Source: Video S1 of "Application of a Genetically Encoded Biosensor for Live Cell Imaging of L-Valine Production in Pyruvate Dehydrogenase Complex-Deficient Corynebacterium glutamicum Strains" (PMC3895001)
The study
The authors follow single cells of engineered L-valine production strains of the bacterium C. glutamicum in microfluidic chips, using a genetically encoded sensor for amino acids inside the cell.

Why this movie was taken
It shows the basic strain, ΔaceE (no functional pyruvate dehydrogenase complex), with the Lrp-sensor in the chromosome and a plasmid overexpressing the L-valine synthesis genes ilvBNCE. Phase contrast is overlaid with eYFP (yellow), the sensor output, which reports cytosolic branched-chain amino acids or L-methionine. One microcolony is filmed in a flow-fed monolayer chamber (40 × 40 µm, 1 µm high). Medium is CGXII with 154 mM acetate and 222 mM glucose, then CGXII with 222 mM glucose only; the paper gives the change at 18.5 h for this experiment. Images were taken every 15 min; no clock is visible in the frames supplied, and the movie's exact time span is not stated. A title card comes first. Scale bar 10 µm.

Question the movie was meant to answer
How do growth and sensor signal of individual cells behave over time before and after the medium change?

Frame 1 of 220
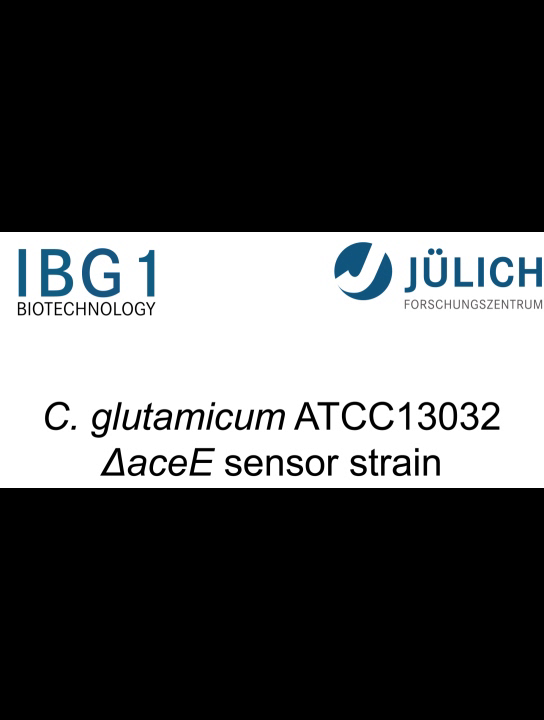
The system is a clone of *Corynebacterium glutamicum*, a rod-shaped bacterium known to elongate at its poles and divide by snapping, so that sister cells often end up in V-shaped pairs. Without *aceE*, the cells lack a working pyruvate dehydrogenase complex and cannot make enough acetyl-CoA from glucose-derived pyruvate. They therefore need acetate, which they activate to acetyl-CoA, to feed the TCA cycle and lipid synthesis. The plasmid-borne *ilvBNCE* genes boost the route that joins two pyruvates and converts the product to L-valine.

In the sensor, the regulator Lrp binds branched-chain amino acids or methionine and activates the *brnFE* promoter, here driving eYFP. The signal follows the internal amino acid pool, not secreted valine, and it lags because eYFP must be made and mature. eYFP is also usually stable, so growth dilutes it, while arrested cells can retain it.

Removing acetate tests whether growth stops and pyruvate is redirected to valine, and whether sister cells respond alike. The expectation is growth with low signal first, then arrest with rising signal, but cells may differ.

This frame is only the title card naming the ΔaceE sensor strain. No cells are visible, so their starting number, growth state and eYFP level cannot yet be judged.

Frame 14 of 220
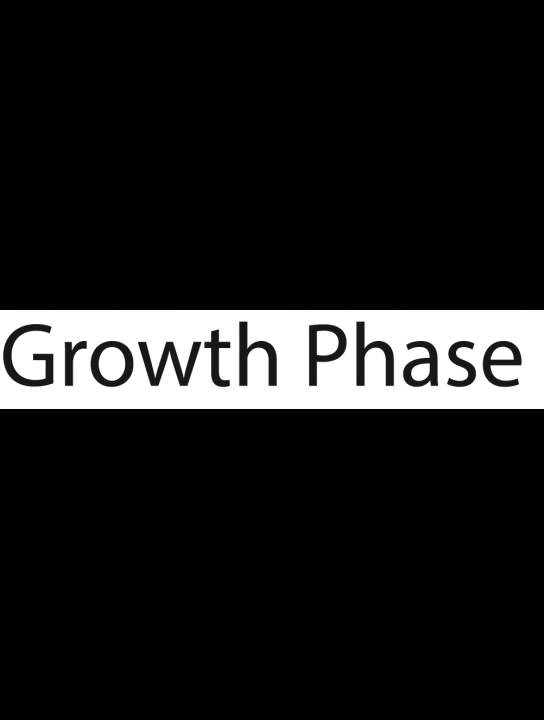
The colony is about to be followed through its growth phase, as the second title card announces; no cells are shown yet, so neither growth nor eYFP has been observed. The label presumably covers the period when the medium still carries acetate alongside glucose. In that medium the ΔaceE cells can bypass their missing enzyme: acetate supplies acetyl-CoA, while glucose supplies sugar phosphates, pyruvate and other precursors.

In other work on PDHC-deficient *C. glutamicum*, little L-valine accumulates while acetate lasts, partly because acetate slows glucose uptake and growth itself uses carbon and amino acids. Low eYFP would fit that state here, although the *ilvBNCE* plasmid could raise the internal pool early. A cell that is already bright could instead carry eYFP made in the preculture; if it divides and its descendants dim, dilution of inherited eYFP would be a likely explanation.

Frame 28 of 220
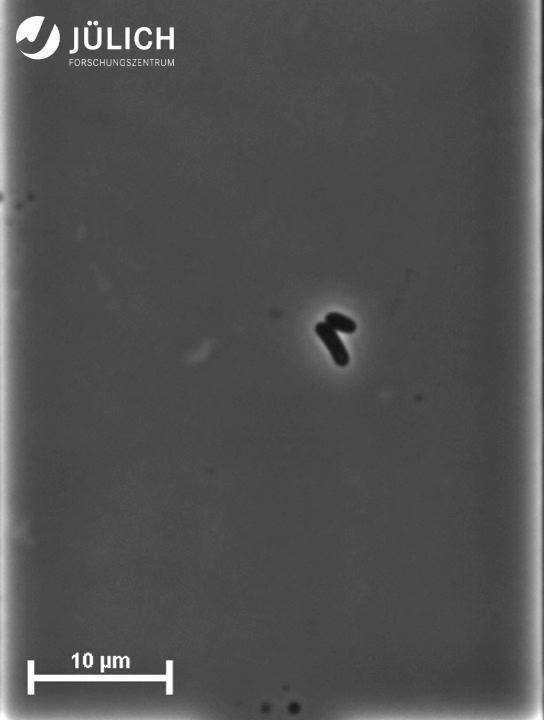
The colony starts from two rod-shaped cells, probably sisters from a recent division, since they still touch at one end and splay into a V. In *C. glutamicum*, this shape is known to arise when the outer wall layer tears on one side after the septum forms, so that the daughters hinge apart. The division itself is not seen here, so two cells trapped together remain possible. One cell is clearly longer, roughly 3.5–4 µm against a little over 2 µm, which could reflect off-centre septum placement or unequal elongation since division.

Neither cell shows visible eYFP. The sensor promoter has therefore been weakly active so far, despite the *ilvBNCE* plasmid, and little eYFP was carried over from the preculture, which argues against the bright-inheritance case raised earlier. The internal amino acid pool is probably low, although weak eYFP could fall below the display threshold. Growth cannot be judged from this first view.

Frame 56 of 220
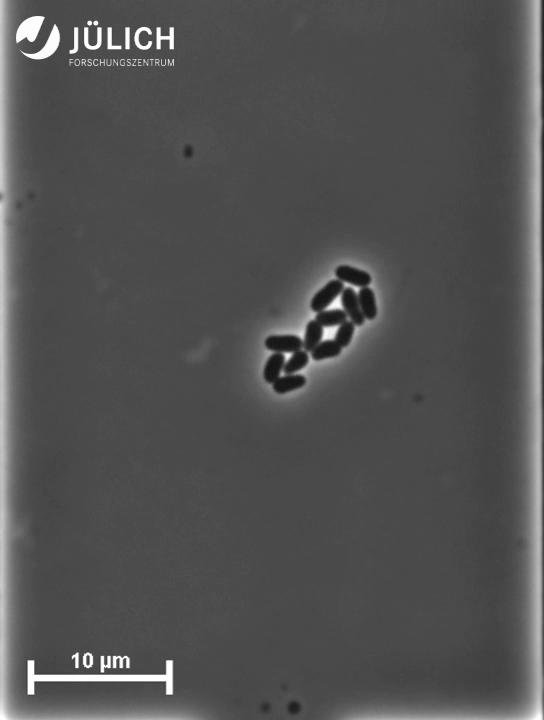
The clone is growing steadily, from two cells to about twelve, or just over two and a half doublings. Each image is held for two movie frames, so if a frame stands for 15 min the colony is seen every 30 min and cell number doubles about every 2.7 h. Total cell area grows more slowly, doubling about every 3.5 h, because the longer founder began close to division and cells became shorter on average. Such growth implies that the ΔaceE cells are getting enough acetyl-CoA, almost certainly from acetate. The longer founder divides first and the shorter one follows, so the early size difference also reflected a head start in the cell cycle. Divisions stay loosely in step: the cells mainly elongate at the six-cell stage, then most divide close together late in the interval.

Daughters swing into V and near-right-angle pairs, as expected of snapping division, and their joined or touching ends leave gaps inside the colony.

No cell shows visible eYFP. The internal pool is probably kept low by protein synthesis, export and limited pyruvate supply, despite *ilvBNCE*, while growth also dilutes any eYFP made. These causes cannot be separated here.

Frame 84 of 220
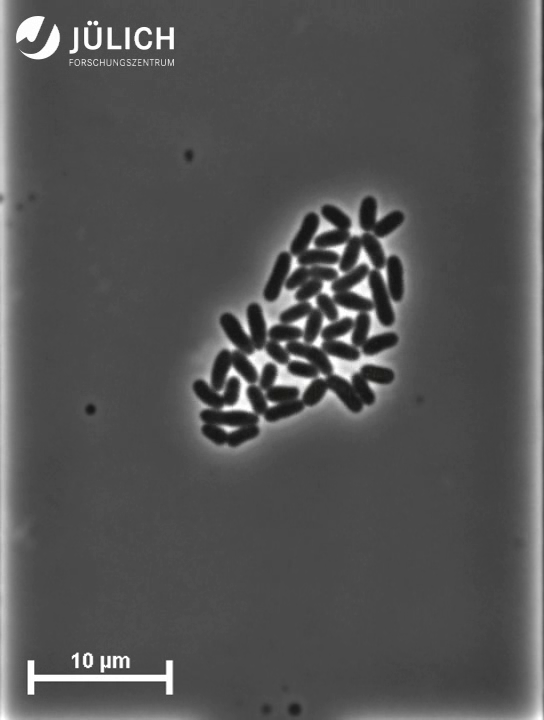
The clone keeps growing on acetate plus glucose, from 12 to about 45 cells, nearly two further doublings. At 15 min per frame that is about 3.7 h per doubling, by count and by total cell area alike. Cell area grew at almost the same pace in the previous interval, so growth is close to steady and the faster early count came from one founder starting near division. Divisions still cluster, first around the transition from 12 to about 20 cells and again just before this frame, but synchrony is loosening: short newborns now lie beside long cells not yet separated.

Snapping and elongation open the central ring of cells, then pack the two halves into one broader, disordered patch.

Most cells remain without visible eYFP, so the amino acid pool is probably still low. One or a few cells at the colony edge show a trace of signal, barely above background. They lie where a bent cell, or unseparated sister pair, had lagged in dividing, so slower dilution may contribute, but so weak a signal is not yet secure.

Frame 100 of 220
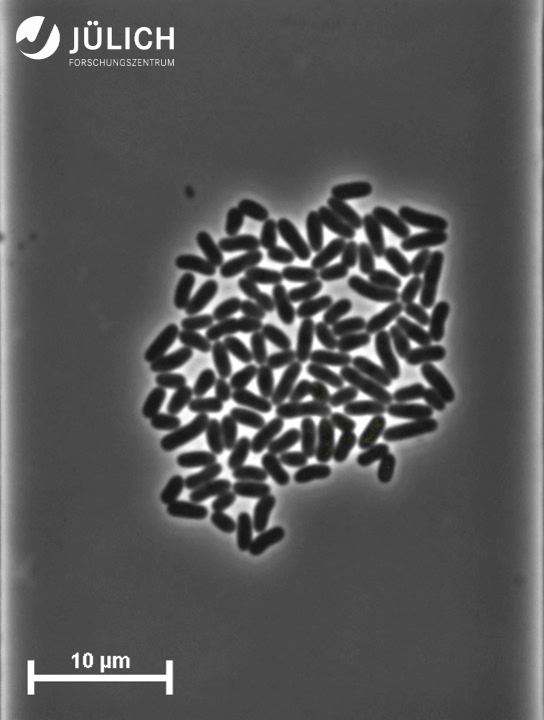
The clone is still in its acetate-supported growth phase, going from about 45 to roughly 110 cells. At 15 min per frame that is about 3 h per doubling, slightly faster than before, and total cell area agrees. Divisions are now spread through the interval, which suggests the founders' synchrony has largely faded. Snapping keeps making V pairs, and elongating cells push the colony into a broad, loosely packed monolayer.

The trace of eYFP is now confirmed: one cell at the lower margin keeps it throughout, while several neighbours, including a bent cell farther in, are fainter. The marginal cell barely elongates and does not divide while the clone more than doubles. Poor dilution probably helps it retain eYFP, but a larger amino acid pool could also accompany slow growth. The clustering hints at shared ancestry, not proven here.

Most cells stay dark, so there is no colony-wide valine response. By frame count, the switch to glucose alone should be close.

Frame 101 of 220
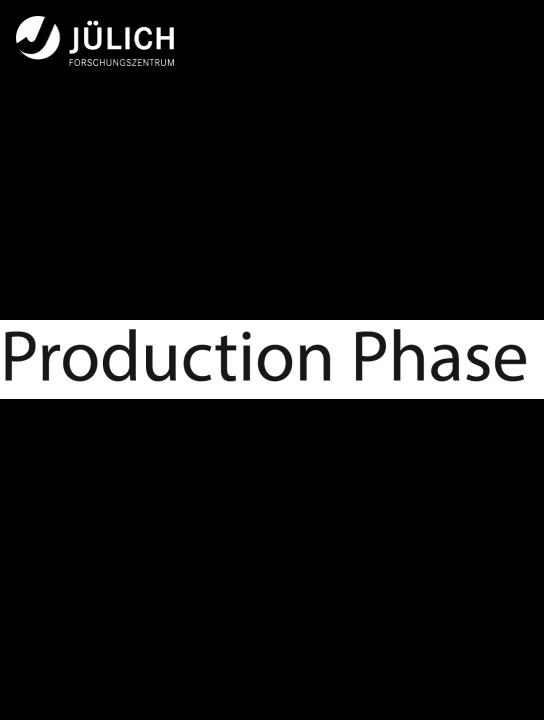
The clone is about to lose its acetate: the card announces the production phase, on glucose alone, but shows no cells, so no response has been observed yet. About 72 frames separate the founders from the last colony view, or 18 h at 15 min per frame. That fits the reported 18.5 h switch. Because every image is held for two frames, distinct views would then be 30 min apart, meaning that every second acquisition is shown; had all the 15-min images been shown, the phase would span only 9 h, so the longer scale is the better guess. On it, cell number doubled about every 3.1 h on average.

In this flow-fed chamber, acetate should wash out quickly rather than run down gradually as in a batch culture. Without PDHC, the cells would then run short of acetyl-CoA for the TCA cycle and lipids, while glycolysis probably keeps making pyruvate for the *ilvBNCE* enzymes. Growth should falter first, with eYFP following after synthesis and maturation. If eYFP rises in cells that have stopped growing, reduced dilution alone cannot explain it; new synthesis is needed. The slow, faint marginal cell will show whether early signal predicts a stronger response.

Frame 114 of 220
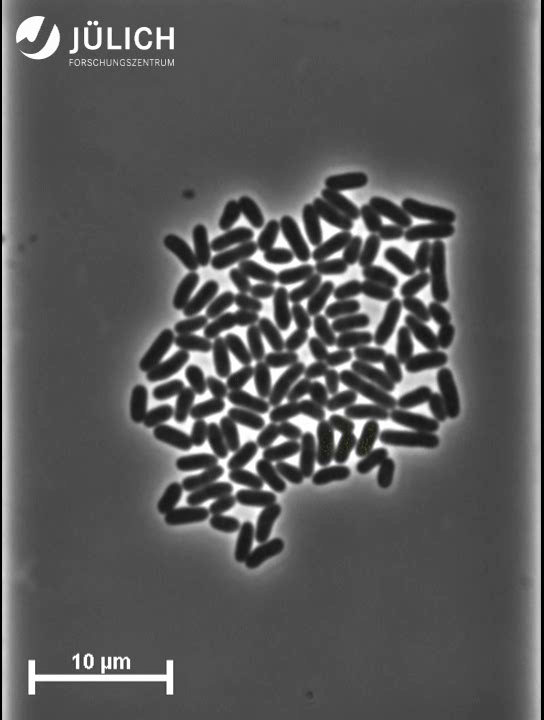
The clone enters the production phase with no visible response yet to losing acetate. It still has roughly 120 cells, close to the last growth-phase count given the counting error. The card probably filled most of these frames, as the earlier cards did, so little real time may separate the two views and the similar count is not evidence of arrest. Short newborns, V pairs and long cells lie side by side, as expected if divisions were unsynchronised up to the switch, so cells meet acetate loss at different cell-cycle stages.

Nearly all cells remain without visible eYFP. The faint signal is confined to a small cluster at the lower margin, including a bent cell or V pair and its neighbours. It is barely above noise, so its graininess should not be read as protein clumps. This signal predates the switch and therefore cannot be a response to it. The cluster gives a baseline for testing whether these cells respond earlier or more strongly.

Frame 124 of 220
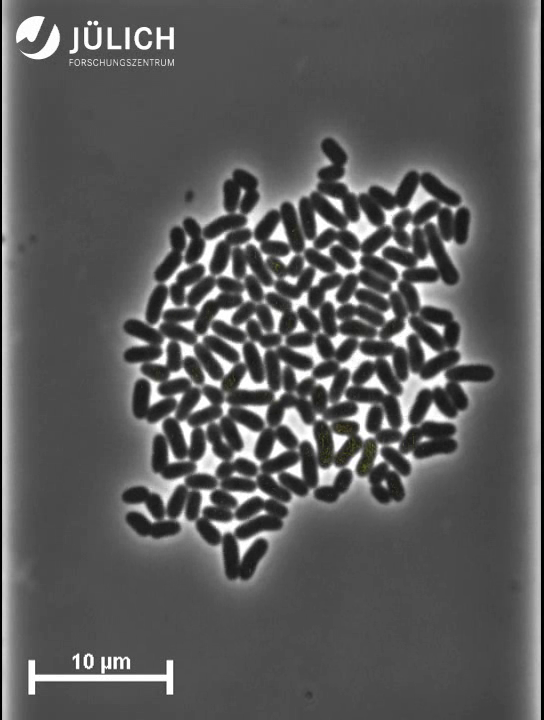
The clone is losing growth speed soon after the production-phase card, while its sensor response starts in only a few cells. By count it goes from about 120 to roughly 160 cells, but total cell area rises only about 20% in some 2.5 h, whereas the earlier pace would have added about 75%. Most of the new cells therefore come from finishing divisions at a shorter length, and by the end area is growing only about 4–5% per hour. Residual acetate, stored acetyl-CoA or existing cell-cycle commitment could sustain this remnant of growth. A fall this fast fits acetate washing out and acetyl-CoA running short.

The marginal cluster brightens while its four cells barely elongate and do not divide. Reduced dilution cannot explain that, so they are probably making or maturing new eYFP, consistent with a rising amino acid pool. Because their signal predates the switch, acetate loss may only be amplifying it. A faint signal next appears in a cell just inward of the cluster, then in scattered cells elsewhere, including the far side. This scatter argues against one lineage or a nutrient gradient as the sole cause, but most cells remain dark.

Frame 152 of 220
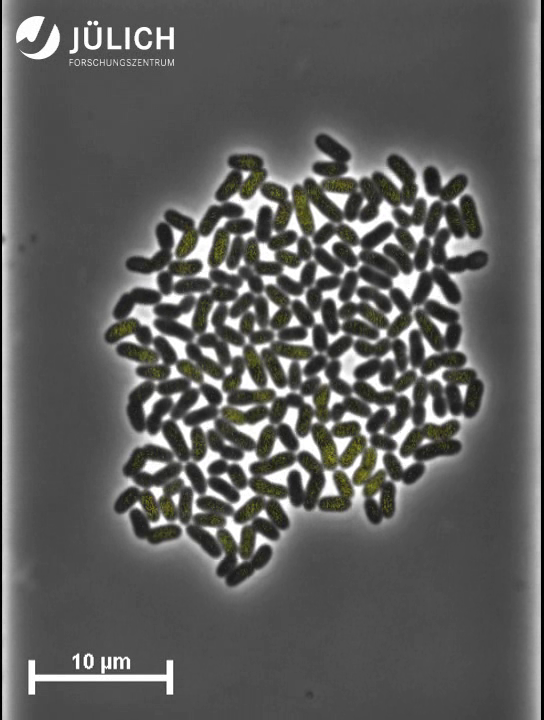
The colony all but stops growing for several hours and then begins to grow again, while its sensor response spreads throughout. Total cell area gains under 3% in about 3.5 h (frames 129–143), the outline stands still, and individual cells enlarge by well under 1% per hour. Acetyl-CoA shortage is the likely brake. From about frame 145 area creeps up again, by roughly 2% per hour. Cell number still rises from about 160 to 205, so the divisions probably mostly finish septa in existing long cells.

eYFP climbs gradually in scattered cells even during the standstill, when the share with clear signal rises from under a tenth to about a third; by the end about half show it. Accumulation without growth means new synthesis, so these cells still make protein, which fits pyruvate shifting from biomass toward valine. Dark cells beside bright ones are hardly growing either, so arrest alone does not set the response; cells may differ in valine synthesis, export, plasmid dose or sensor expression.

The marginal cluster stays among the brightest, so early signal did predict a stronger response there. One of its cells now divides and both daughters stay bright, so the cluster was slow, not permanently arrested.

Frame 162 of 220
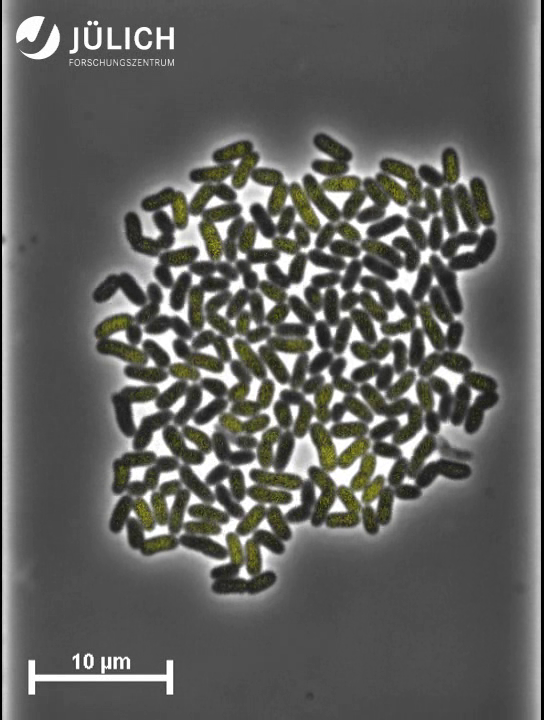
The colony's growth is recovering on glucose alone while its sensor response strengthens. Total cell area rises about 9–10% in roughly 2.5 h, faster toward the end, after the near standstill of the preceding hours. The widening outline is therefore mostly new biomass, although hinging daughters also push neighbours apart and open gaps. Long cells, including two neighbouring eYFP-positive cells near the marginal cluster, snap into V pairs and both daughters keep their signal. Since no acetate is supplied, the cells have probably found a small internal source of acetyl-CoA, but nothing here reports which.

eYFP rises by about half on average, mostly in cells that were already positive, whereas several neighbours stay dark. New synthesis therefore outpaces dilution even as growth returns, consistent with a rising amino acid pool.

Late in the interval, a cell at the margin opposite the scale-bar side of the colony turns pale, losing both its phase-dark body and its eYFP, and a second pale remnant appears inside. Loss of cytoplasm through lysis is the likely reading, perhaps from weakened envelope synthesis without acetyl-CoA, but two cells cannot establish the cause.

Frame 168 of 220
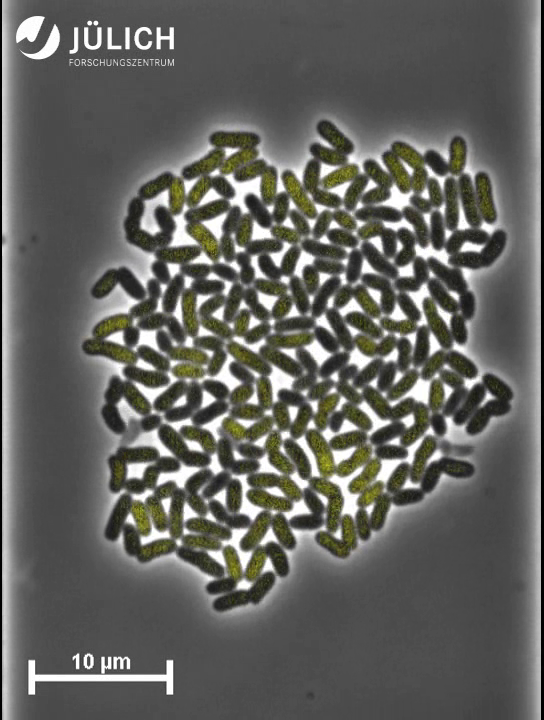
The colony's growth speeds up further without supplied acetate. Total cell area rises about 10% in 1.5 h, a doubling time near 11–12 h, and individual cells enlarge by about 5–6% per hour, so this is real elongation and not only daughters hinging apart. Cells at the outer margins and in the marginal cluster snap into V pairs. A possible source of acetyl-CoA is pyruvate:quinone oxidoreductase, known to make acetate from pyruvate in *C. glutamicum*, although in other work it does not supply enough to replace the missing complex (PMC4625470). The movie cannot test this.

The sensor response strengthens at the same time: average eYFP rises by roughly 40%, and more of the formerly dark cells cross into visible signal. Bright cells, including daughters in the marginal cluster, keep theirs, so synthesis exceeds the renewed dilution. Dark cells still lie beside bright ones.

A third cell turns pale at the end, on the flank opposite the first lysed cell. It had little eYFP, so probable lysis is not confined to strong responders. The earlier remnants persist.

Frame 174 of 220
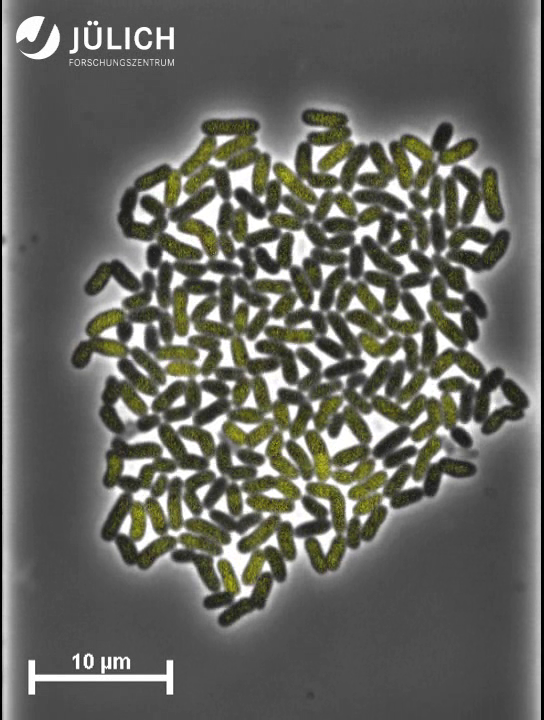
The colony keeps making cell mass on glucose alone while its sensor response goes on rising. One isolated eYFP-positive cell at the margin farthest from the scale bar lengthens from about 3.5 to 4 µm without dividing, and total cell area gains about 9% in 1.5 h, a doubling time near 12 h. Continued growth this long after a flow-fed medium change argues against leftover acetate and suggests a small, sustained internal source of acetyl-CoA, possibly through pyruvate:quinone oxidoreductase.

A bright cell inside that margin bends at its middle and then snaps into a V, and both daughters stay bright. Average eYFP climbs by about a quarter, and about nine in ten cells now show at least a faint signal. Since growth dilutes the protein all the while, synthesis must more than replace it. Division spreads the signal to sisters, so bright patches probably partly reflect ancestry, yet some dark neighbours remain.

The lysed remnants on both flanks fade and shrink as their contents disperse, and no further cell clearly lyses.

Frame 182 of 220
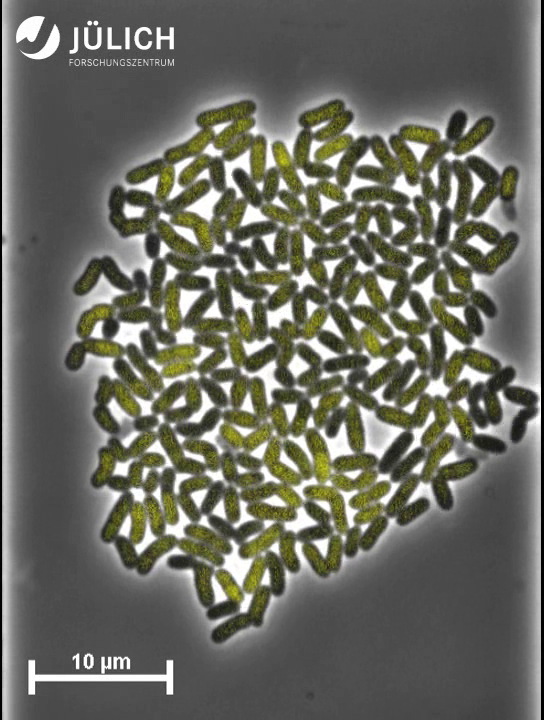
The sensor response now reaches nearly all cells, including ones that had seemed unresponsive, while the colony still grows slowly. Dark interior cells gradually gain faint eYFP, strong responders become brighter, and by the end about 95% of cells show some signal. A few remain dark, including a group on the flank near the chamber wall, which argues against a mere display change. Since growth still dilutes eYFP, these late cells are probably making more of it as their amino acid pools cross the sensor's threshold.

Total cell area rises about 9% over roughly 2 h. That suggests a doubling time near 16 h, slower than a few hours earlier, so the recovery of growth has passed its peak.

A long eYFP-positive cell at the outer margin loses one half between two successive images, within about 30 min: that half turns pale and empty while the other stays dense and bright. A completed septum had probably sealed the daughters apart, so only one lysed. Lysis therefore affects responders too, perhaps through a weak new pole or envelope.

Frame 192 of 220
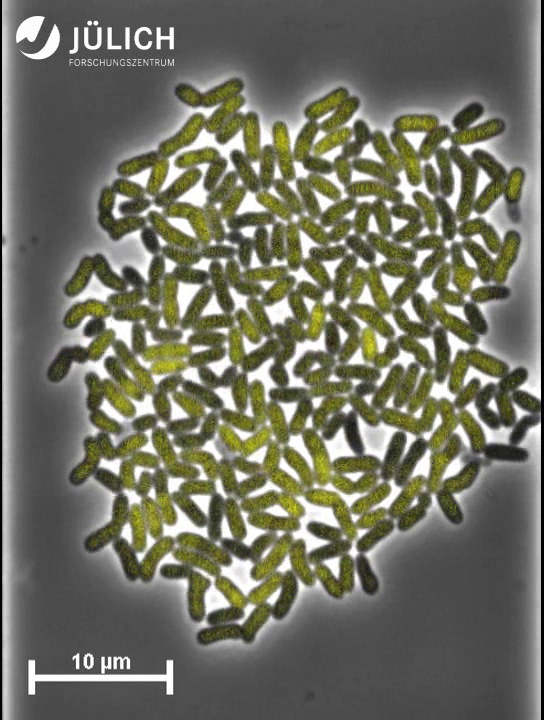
The sensor response deepens across the nearly fully labelled colony while growth slows further. Cells across the interior and on the side farthest from the scale bar gain eYFP, typical cells brighten by about half, and two interior cells become particularly bright, so amino acid pools probably keep rising and new eYFP outpaces weak dilution. Most of the near-wall group stays dark. Total cell area grows about 9% in roughly 2.5 h, a doubling time near 20 h, although the nearby wall blurs this. Division continues: at the far margin, an eYFP-positive cell snaps into a V between successive images, and both daughters stay labelled.

One eYFP-positive cell beside a gap loses its signal within about an hour, turning patchy and then dark; it narrows but remains phase-dark. That is far too fast for dilution, and unlike the lysed cells it keeps a dense body. A bent pair on the free flank also drops abruptly, though only partly. Membrane damage letting eYFP leak out, or acidification quenching this pH-sensitive protein, is a plausible guess; darkness therefore need not mean a low amino acid pool.

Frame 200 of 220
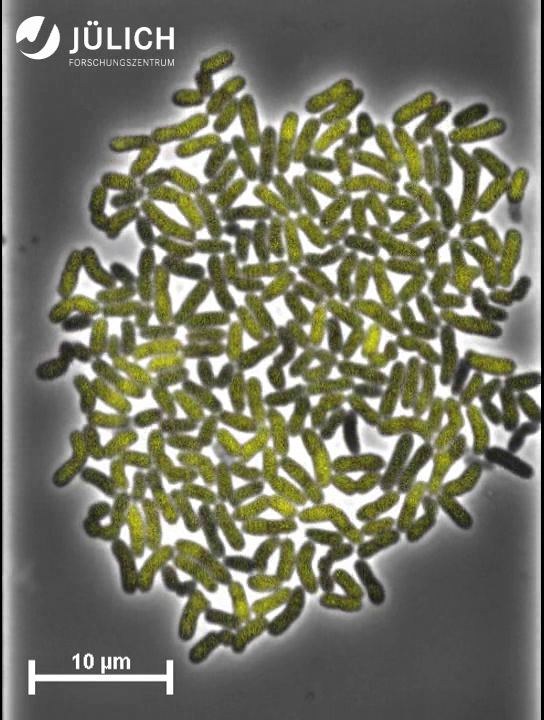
The colony is still growing and dividing without supplied acetate, more slowly than before, while its nearly colony-wide sensor response holds or rises slightly. The outline lengthens about 8% along the chamber in roughly 2 h and also moves outward on the free flank, but total cell area gains only about 5–6%, a doubling time of 20–25 h. Much of the added reach therefore comes from daughters hinging outward at the farthest margin.

Weakly labelled cells divide too: one at the lower margin snaps between successive images and shoves a neighbouring V pair aside, and another hinges near the wall. An almost unlabelled cell there lengthens from about 3.1 to 3.7 µm, so low eYFP can accompany active growth, perhaps through dilution or a smaller amino acid pool. Yet across the colony, brighter cells enlarge almost as fast as dim ones, so a high signal does not mark arrest. Most bright cells stay bright, so synthesis probably balances dilution.

The cell that lost its signal stays dense and dark. A second one, inward of the near-wall group, loses eYFP within about 30–60 min, again suggesting leakage or quenching rather than dilution.

